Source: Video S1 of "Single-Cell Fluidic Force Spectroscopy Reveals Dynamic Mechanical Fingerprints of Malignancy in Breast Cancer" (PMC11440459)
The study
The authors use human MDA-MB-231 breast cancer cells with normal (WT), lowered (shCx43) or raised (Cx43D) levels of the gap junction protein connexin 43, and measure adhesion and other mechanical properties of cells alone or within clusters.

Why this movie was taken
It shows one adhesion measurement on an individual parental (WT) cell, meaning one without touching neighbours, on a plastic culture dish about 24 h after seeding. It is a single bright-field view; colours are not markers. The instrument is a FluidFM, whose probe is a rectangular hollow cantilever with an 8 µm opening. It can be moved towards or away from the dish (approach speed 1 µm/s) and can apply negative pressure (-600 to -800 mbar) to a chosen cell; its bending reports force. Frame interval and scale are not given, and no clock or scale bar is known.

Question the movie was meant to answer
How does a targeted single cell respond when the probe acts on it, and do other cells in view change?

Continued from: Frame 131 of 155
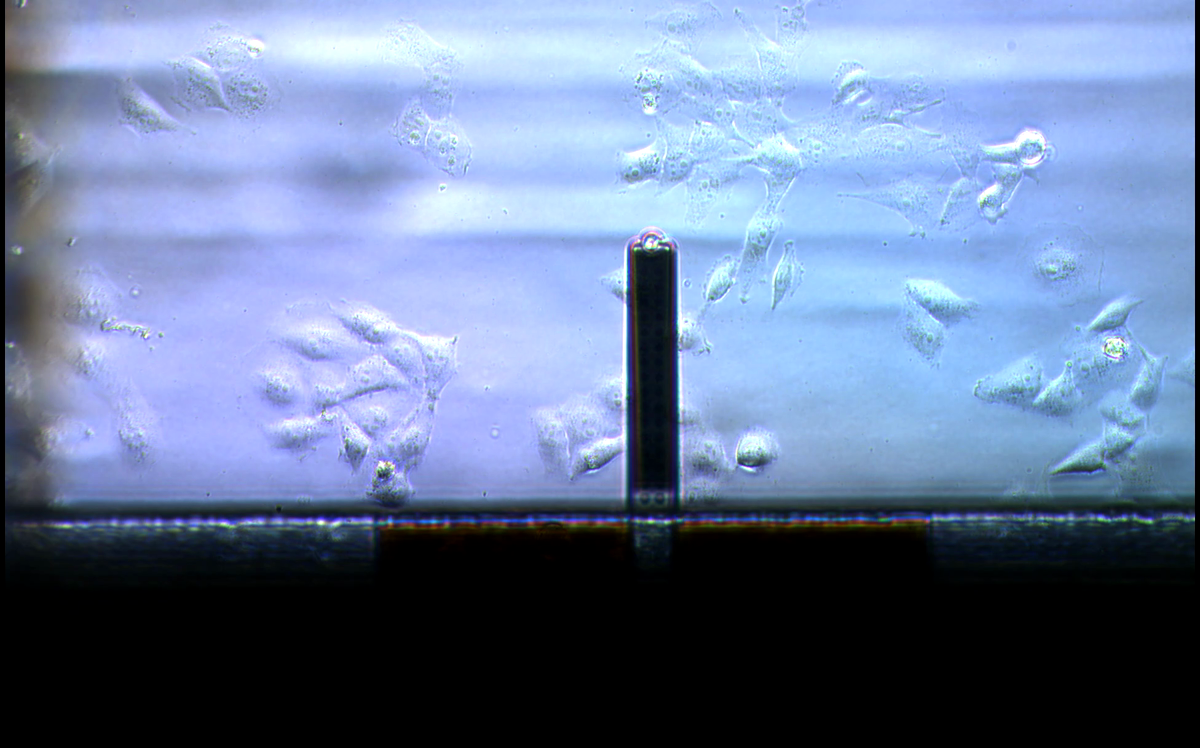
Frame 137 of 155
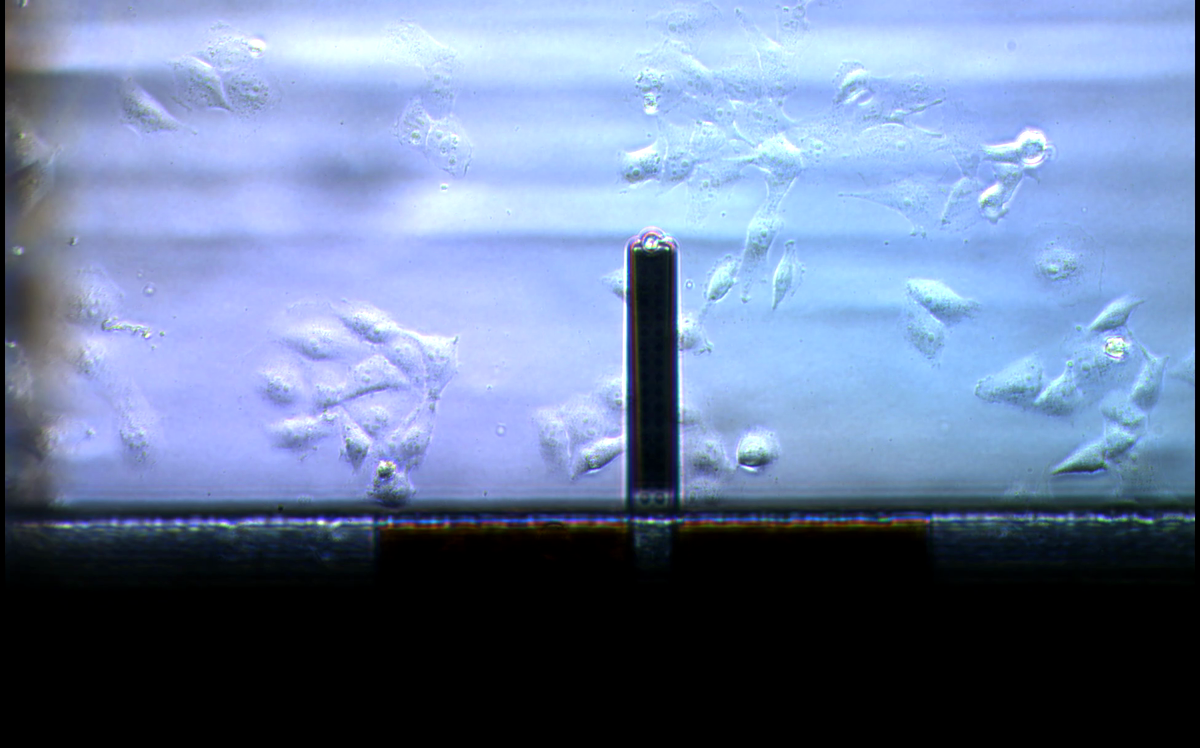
The target cell appears to be gathered at the probe, which has stopped rising: the cantilever's fringes no longer change, while the bright fold beside the aperture spreads further across the rim. This is probably a slack process or edge of the captured cell rearranging at the tip. No part of the cell visibly reaches the dish, although a tether hidden beneath the tip would not be seen.

The attached cells keep their margins and shared borders, and in the last step they all begin to shift together very slightly, the first sign that the dish is moving. Small round particles suspended in the medium drift the same way on both sides of the cantilever, so one approaches the probe while another moves away from it. Flow into a suction opening would draw both toward it, so this is background flow, and the cells' adhesions easily resist its drag. Suction may still be acting, because a well-sealed aperture would draw in little medium.

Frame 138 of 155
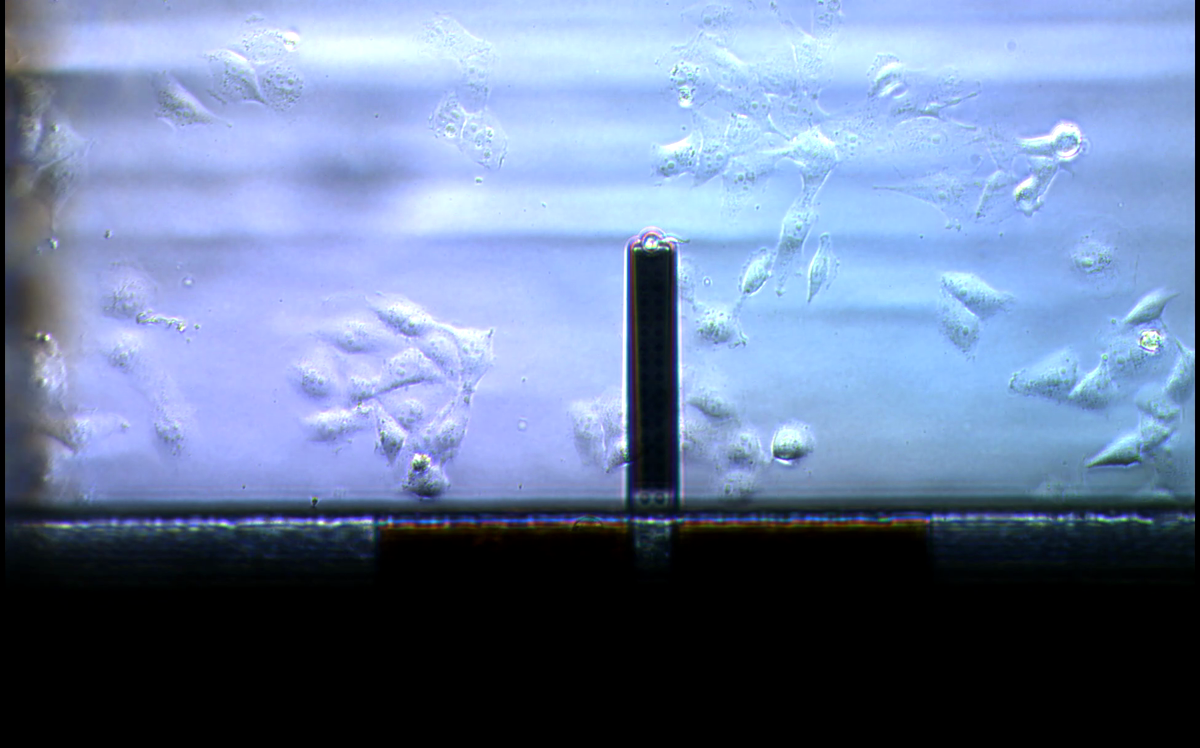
The target cell has most likely come free of the dish and is now carried by the probe. All the attached cells and adherent debris shift together relative to the cantilever in one frame, by about three quarters of its width, so the dish has been moved beneath the probe and the cells have not crawled. That move uncovers part of the ground that lay under the tip, and no spread cell body appears there.

In the same step the fold on the rim opens out into a bright process that points the way the dish moved. It was not visible beside the tip a frame earlier. Being held to the tip and lying out of the dish's focus, it is probably a freed end of the captured cell, swung out by drag from the moving medium. Its dark far end sits where a small speck on the dish would now lie, so it could instead have been pulled out by a last thin tether; this frame cannot distinguish the two.

Suction probably still holds membrane and cortex at the opening. The cells bordering the shaft are partly uncovered and still attached, and the bystanders are undeformed, so detachment appears selective.

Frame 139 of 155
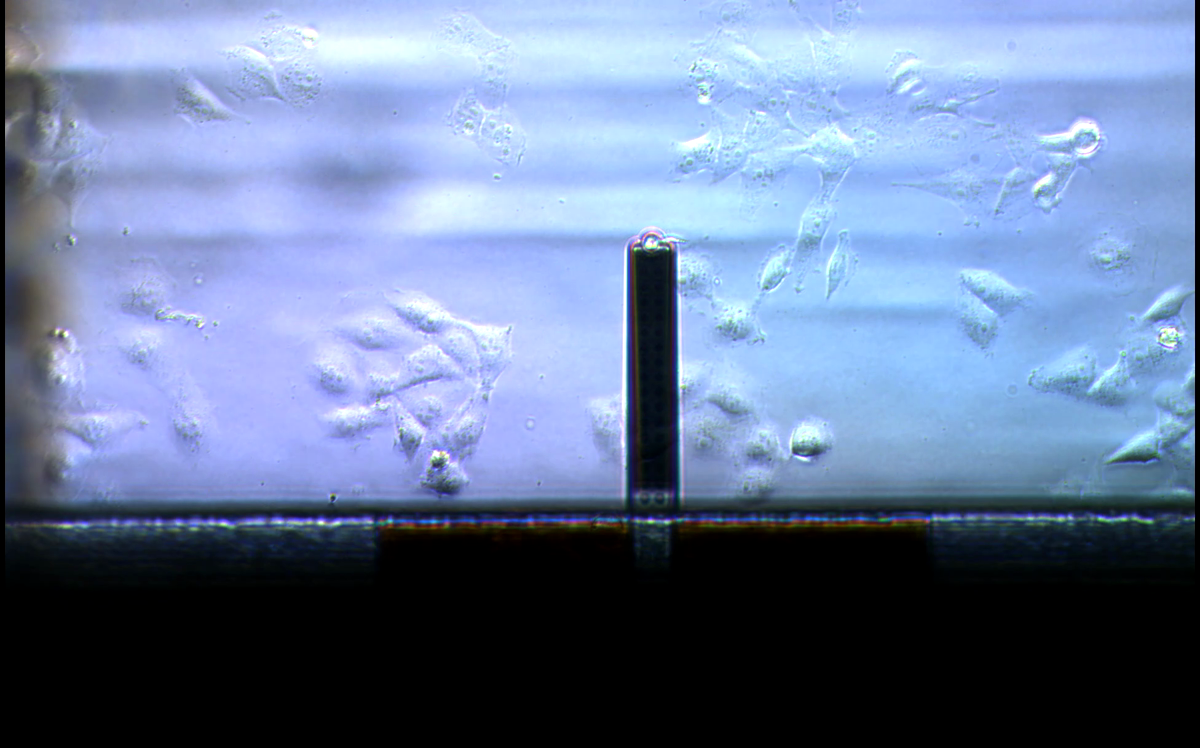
The target cell travels with the probe, free of the dish. The attached cells keep moving as one sheet past the cantilever, while the bright aperture and the extended process beside the tip stay with the probe. A small dark speck that lay at the process's far end now moves on with the dish, leaving a clear gap. If a tether joined them it has broken, and the process neither follows nor snaps back, so it belongs to the captured cell.

More of the ground formerly under the tip is exposed. No spread body is left, but the speck lies on the target's former long axis, close to where the aperture stood, with a faint streak nearby. These could be scraps of adhesion or membrane from the detached cell, or older debris that the probe had hidden. In HeLa cells lifted the same way, traction foci persisted after the pulling force had returned to zero, implying adhesion components still on the substrate (PMC10103301).

The cells beside the shaft come out from under it without being dragged. Small round particles lag behind the sheet, which confirms they float, whereas the bystanders keep their spacing and footholds.

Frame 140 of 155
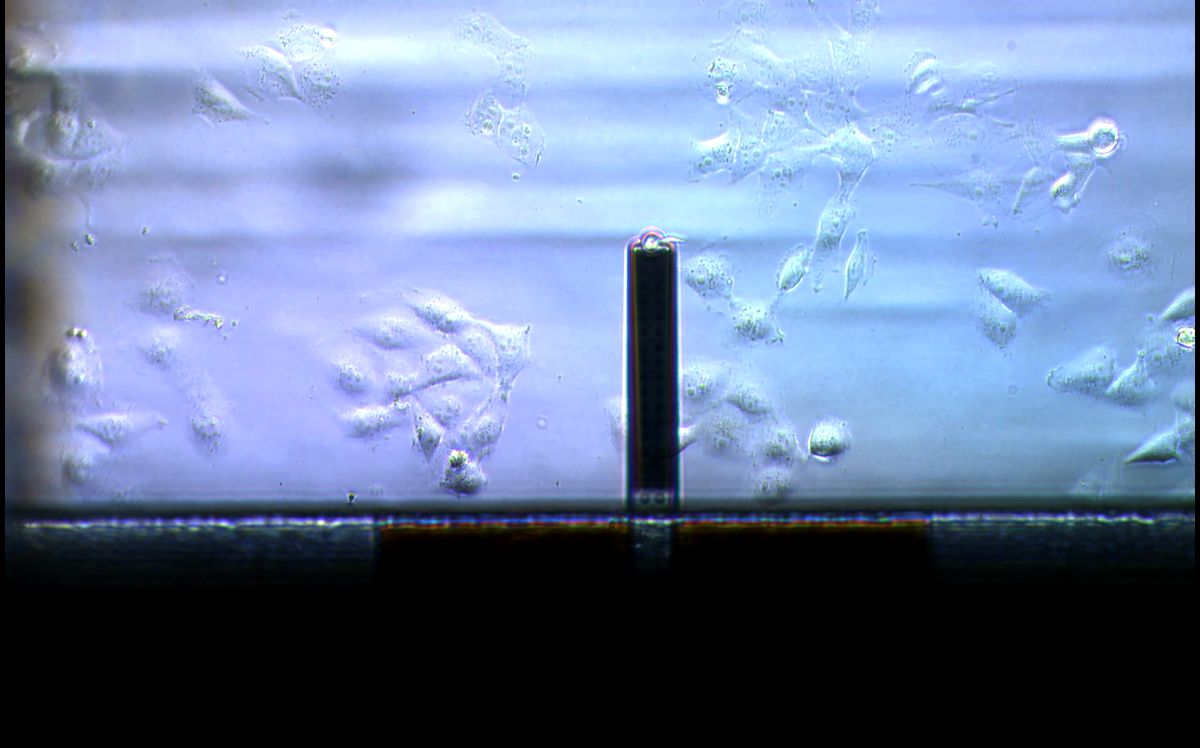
The target cell still appears to be held at the probe's aperture, free of the plastic. The dish carries the attached cells past the probe by another step, yet the bright contrast at the opening and the short process beside the tip stay in place, and the process neither lengthens nor bends toward the moving cells. A tether to the dish should have stretched, so the process is free at its far end and suction is probably still gripping membrane and cortex. The small speck and faint streak left along the target's former position move on with the dish.

The granular cell that lay partly under the shaft, just behind the tip, is now almost fully exposed and remains spread with its margin intact, so its adhesions withstood the nearby measurement. At the far side, a cell's long, thin process keeps its length and its position beside adherent debris, as expected for passive transport. The round suspended particles lag the dish, whereas small specks stuck to it keep pace.

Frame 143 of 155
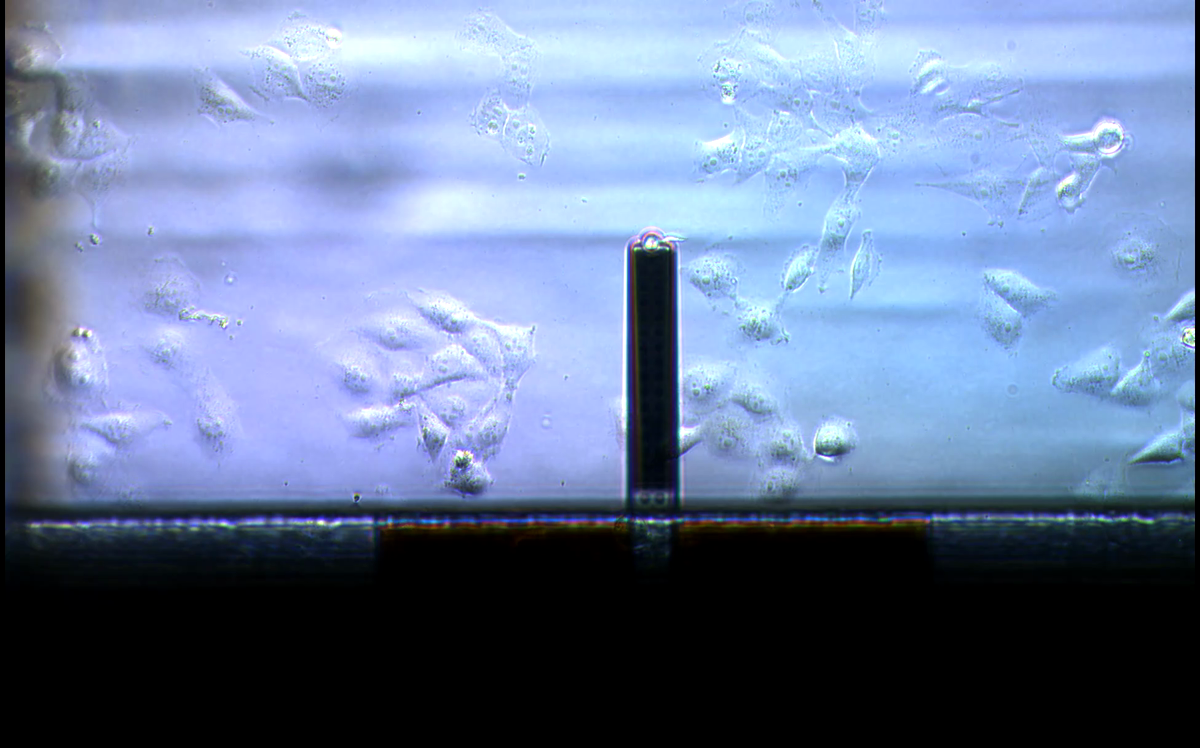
The target cell still appears to be held at the probe's aperture, off the plastic, now that the transport has ended. The attached cells make one last small shift together in the first step and then stop, while the bright aperture contrast and the short process stay with the tip. The process keeps its length and only turns very slightly as the dish comes to rest, which fits a free end relaxing in the medium and not a loaded tether. Suction probably still grips the cell's membrane and cortex, although the rounded body expected of a freed cell is hidden.

The bystanders, including the granular cell just behind the tip, keep their spread shapes and contacts, and a distant cell's thin process stays beside its adherent debris. Start and stop therefore did not overload their adhesions. Floating particles keep drifting after the dish halts, so the medium flows independently of dish motion, too gently to disturb attached cells.

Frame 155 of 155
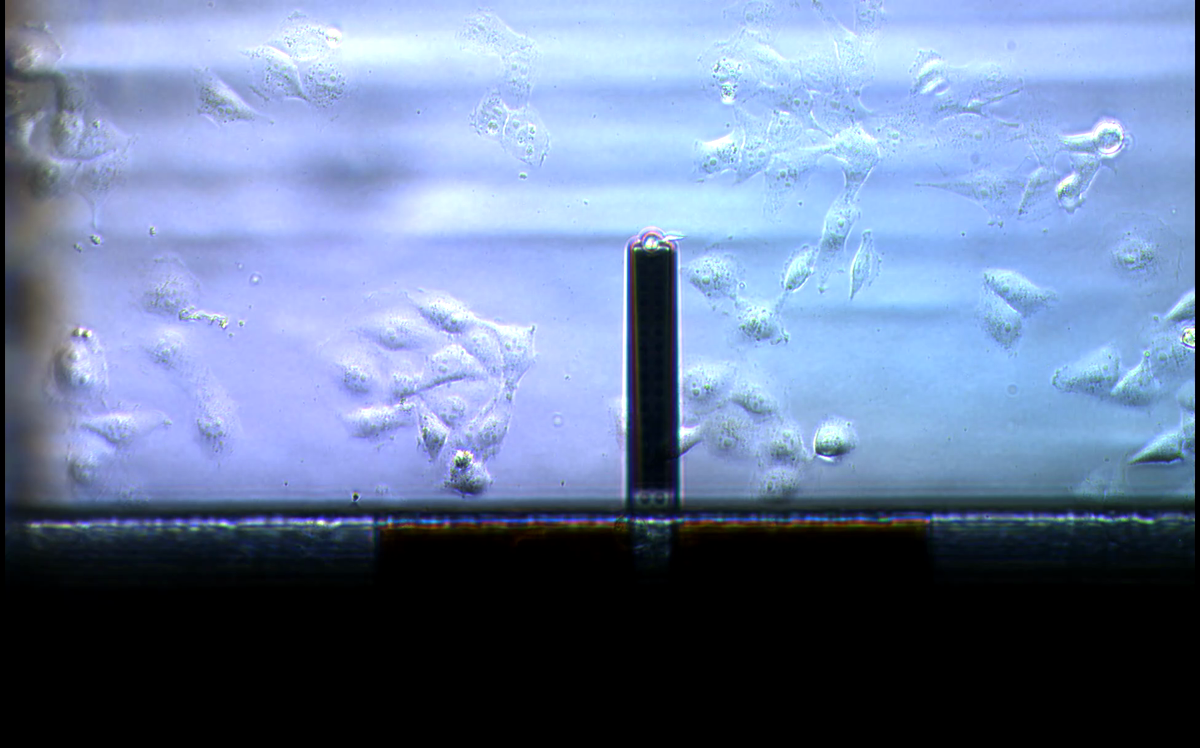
The target cell probably remains captured at the aperture and off the dish through the end of the movie. The short process keeps its length and stays attached to the tip, turning slowly by a few degrees while the dish and probe are still, as a free end would in gently moving medium. There is no sign of the cell dropping away or spreading again, so if suction persists, membrane and cortex are still sealed to the opening. The cell body is never seen clearly, so its final shape, viability and exact moment of release stay unknown.

The bystanders keep their paired borders, thin processes and footholds, so neither the pull nor the later transport visibly loosened them. This stretch is probably too short to reveal migration or slower signalling responses. Suspended particles keep drifting in one direction on both sides of the cantilever, toward it on one side and away on the other, so background flow and not suction drives them.

Overall, the frames fit capture, then a slow pull under which the target's two ends peeled away one after the other, and selective detachment. They cannot give the adhesion force or show a role for connexin 43.

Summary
MDA-MB-231 cells hold themselves to the dish through basal adhesions, which in adherent cells generally are integrins linked to contractile actin. The probe tests that hold by gripping the upper membrane and pulling. In about the first ten frames the aperture over the probable target, a spindle-shaped cell, filled with bright contrast while the shaft stayed still, which fits capture by suction. From about frame 15 to 130 the cantilever went steadily out of focus, which fits a slow rise. The target yielded in sequence under this pull. The end facing away from the neighbouring spindles thinned, began to shorten by about frame 55 and had withdrawn from view by frame 91. The other end shortened from about frame 70, was a faint stub by frame 111 and was gone by about frame 125, as a bright fold gathered on the rim of the tip. From frame 137 to 141 the dish carried the attached cells past the probe by about one and a half cantilever widths. The fold opened into a short process at frame 138 that stayed with the tip, and no spread body appeared on the exposed ground, so the cell was probably free and captured, and remained so through frame 155.

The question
The movie answers much of it. The target was most likely captured early, lost its visible footholds one after the other between about frames 50 and 125, and was lifted off the plastic. The best evidence is the progressive shortening of both ends, and then frames 139–155, where the process and the bright aperture contrast stay with the probe while neighbouring cells and a speck on the dish move on. The cell body is hidden, so the moment of final release, any rounding and viability are unknown, and suction itself is inferred. Other cells showed no visible detachment or loss of contacts; one spread cell beside the shaft slowly ruffled its free margin, with nothing to tie this to the pull. The common shift of the cells is dish transport. Slower or chemical responses would not be seen, and no adhesion force can be read.

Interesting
First, the target's two ends withdrew one after the other, gradually and with no snap between frames. This could mean unequal adhesions, perhaps a front–rear polarity, or simply an off-centre pull. Confidence is high in the sequence and low in its cause. In HeLa cells the position of the grip strongly affects the maximal force, and gripping over the nucleus was chosen to avoid sequential ruptures (PMC9095720). Labelled paxillin imaged from below, synchronised with the force trace, would test it.

Second, a small dark speck and a faint streak lie on the ground uncovered from under the tip (frames 139–155), the speck on the target's former long axis. At frame 138 the speck coincides with the end of the extended process, and a frame later the two are apart. They may be adhesion or membrane scraps, with a last tether breaking, or older debris that the probe had hidden. Confidence is low. In HeLa cells, residual traction foci after full detachment imply adhesion components left on the substrate (PMC10103301). Membrane dye and integrin staining of the footprint would show which link broke.

Third, the rounded cell near the cantilever base stayed round and attached throughout, including the dish move. It may be mitotic, held by residual integrin adhesions and retraction fibres, or poorly spread for another reason. Confidence is high that it stayed attached and low on its identity. A DNA stain, followed by FluidFM measurement of rounded cells, would test this.

